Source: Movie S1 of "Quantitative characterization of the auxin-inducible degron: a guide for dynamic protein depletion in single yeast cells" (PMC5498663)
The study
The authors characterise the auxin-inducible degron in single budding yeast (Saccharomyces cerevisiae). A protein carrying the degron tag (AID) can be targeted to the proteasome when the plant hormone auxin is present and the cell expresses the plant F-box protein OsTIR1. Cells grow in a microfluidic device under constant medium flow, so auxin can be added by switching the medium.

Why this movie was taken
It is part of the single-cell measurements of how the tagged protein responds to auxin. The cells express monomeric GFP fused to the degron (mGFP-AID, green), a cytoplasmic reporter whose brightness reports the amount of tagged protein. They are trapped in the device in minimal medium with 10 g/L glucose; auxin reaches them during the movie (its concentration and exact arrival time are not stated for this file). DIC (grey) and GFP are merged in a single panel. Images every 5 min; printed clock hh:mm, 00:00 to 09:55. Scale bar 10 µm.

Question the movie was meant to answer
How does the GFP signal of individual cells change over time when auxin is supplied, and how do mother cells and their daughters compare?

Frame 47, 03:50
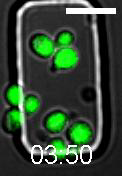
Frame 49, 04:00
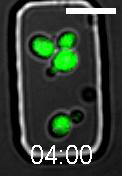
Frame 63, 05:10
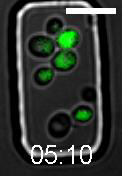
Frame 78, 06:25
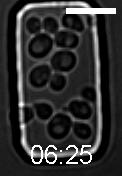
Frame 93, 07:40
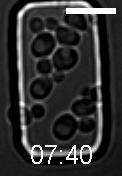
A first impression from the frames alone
Clearing order appears graded by age rather than split into mothers and daughters. Frames, with inferred parentage: the two oldest residents go dark first (lower mother 05:10, upper left 05:20). The central cell, probably the upper left cell's daughter that budded about 01:30, follows at 05:30. The upper right daughter, budded about 02:40, clears at 06:00, and the lower daughter, budded about 03:50, at 06:10. At 05:05-05:10 brightness within the upper group also runs inversely to age: upper left dimmest, central intermediate, upper right brightest. Inference: degradation capacity (OsTIR1, or ligase or proteasome activity) may build up with time since birth, or reporter synthesis per volume may fall. Five cells is very few, and size and cycle phase vary with age.

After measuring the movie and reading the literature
Newborn yeast daughters lose tagged protein late
When auxin reached seven trapped yeast cells, the two newly born daughters named in the paper reached half brightness 33 to 65 minutes after the other five, and this did not follow age, because two equally young cells faded together with their mothers.

The age ladder does not survive a count of all resident cells. It was drawn from five of seven; the two omitted ones contradict it.

The order within the five is correct. The lower mother is dark at 05:10, the upper left cell at 05:20, the central cell at 05:30 with a trace left, the upper right daughter at 06:00 and the lower daughter at 06:10. GFP is refreshed only every 10 min in this file and is clipped at both ends, so the first three differ by one sample each, in the order of their starting brightness. Measured as half-fall they lie within 10 min of one another.

The omitted cells are the central cell's daughter, seen as a bud from 03:45, and the upper left cell's bud, from about 04:05-04:10. They are about as young as the lower daughter, or younger, yet fade beside their mothers. Five of seven cells reach half brightness at 296-306 min, and two of seven at 339 and 361. The rank correlation with age drops from 0.97 to 0.47. The ages of the two original cells are also unknown.

The two late cells are those the supplement lists as born at 04:00 and 04:40, before degradation started at 05:00. What is seen is a split between these two and the other five. What is not tested is its cause. The early young cells may still have shared cytoplasm with their mothers, but my DIC separation test was inconclusive, and the movie has no septum marker. If they had already divided, then not every newborn is slow.

Nor is the delay a clean lag. The lower daughter lost about a fifth of its signal at 05:00 with everyone else, then stalled and rose before falling, which would suit strong synthesis as well as weak degradation. The upper right daughter is saturated at the critical time and slips slightly before its fall. Both finally fall about as fast as the others, as far as a clipped display shows.

The paper already reports the delay, plots it for 7 daughters and 21 mothers in Fig 1G, and proposes either higher synthesis or immature degradation machinery. Fig S2 shows late single-cell traces without lineage labels, and Fig S4 shows equal growth. Faster AID-GFP decay in cells with an age-associated deposit was published in 2015.

What is left is small: two young cells that were not delayed, in one trap, with no second movie.

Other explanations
(1) Continuous gain of degradation capacity with age. For: order of five cells; faster AID-GFP decay in deposit-bearing cells elsewhere. Against: 2 of 7 cells (LL, top) break it; the ages of LM and UL are unknown, and LM was the smaller cell of its pair at 00:00. Probability 0.12. A recovery within the first cycle after division is not excluded.

(2) Starting brightness plus display floor. For: LM<UL<C in brightness matches their clearing order, and half-fall shrinks the three to 296-306 min. Against as a cause of the late pair: LD is dimmest and last; UR and C start alike and differ by 33 min in half-fall. For the mother gradation 0.5; for the daughter delay 0.05.

(3) Size or surface/volume. For: ranks the five perfectly. Against: LL is about UR's and LD's size, top smaller, neither late. 0.1.

(4) G1 in general. Against: LM had just divided (re-buds about 05:10) and is fastest. Daughter-only G1 remains possible and is nearly the best explanation itself. 0.1 for G1 alone.

(5) Auxin trapping through Pma1/pH asymmetry. For: slower depletion at pH 6.8, lower cortical pH in attached buds. Against: newborns and mothers of 1-2 divisions both about pH 7.1. 0.1.

(6) Higher reporter synthesis in newborns, as the paper offers. For: LD's stall and rise (73, 75, 105) after an initial 22% drop look like synthesis against degradation. Against: both then fall from half to a tenth in 7-15 min, like the others' 8-14 min (coarse, floor-clipped). 0.25.

Mechanism probabilities overlap and are not exclusive.

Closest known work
Nearest: PMC5498663 (source, opened): same cells, slow newborn daughters (7 against 21 mothers), same two mechanisms. Left as new: only the within-movie note that 2 young cells, LL and top, are not delayed.

PMC4635334 (opened): AID-GFP in budding yeast decays faster in cells with an age-associated Hsp104 deposit (0.155 against 0.129, 91 cells per category). Same assay and an age-linked speed-up; differs in being a modest rate change in older cells.

PMC4175738 (opened): Pma1/pH asymmetry, similar pH in newborns and young mothers; no degron.

PMC5643315 (opened): Pdr5 and Can1 do not change over early mother ages; no degron.

PMC2756959 (opened): daughter-specific Ace2/Ash1 programme; no degradation assay.

PMC7978357 (opened): IAA efflux via Flr1; no mother/daughter data in the passages read.

PMC12879018 (opened): word search for mother, daughter and single-cell found nothing.

PMC6587778 (abstract only): OsTIR1 level affects depletion.

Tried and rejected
Core-mask measurement with a moving search was rejected for the top cell because it jumped to UR; replaced by hand-placed masks with jitter. DIC separation test: inconclusive, and it removed support for a firm statement about cytokinesis. My earlier wording of a clean lag was narrowed because LD dips by 22% at 05:00 and UR's whole-cell mean slips from 198 to 165 (saturated share .47 to .22) by 05:25 before its fall. P-values in a check are descriptive (related cells, ties, size from mask radii). Transport, pH and daughter-programme leads are not decisive. Searches for aged-cell or heterogeneous AID kinetics gave nothing closer.

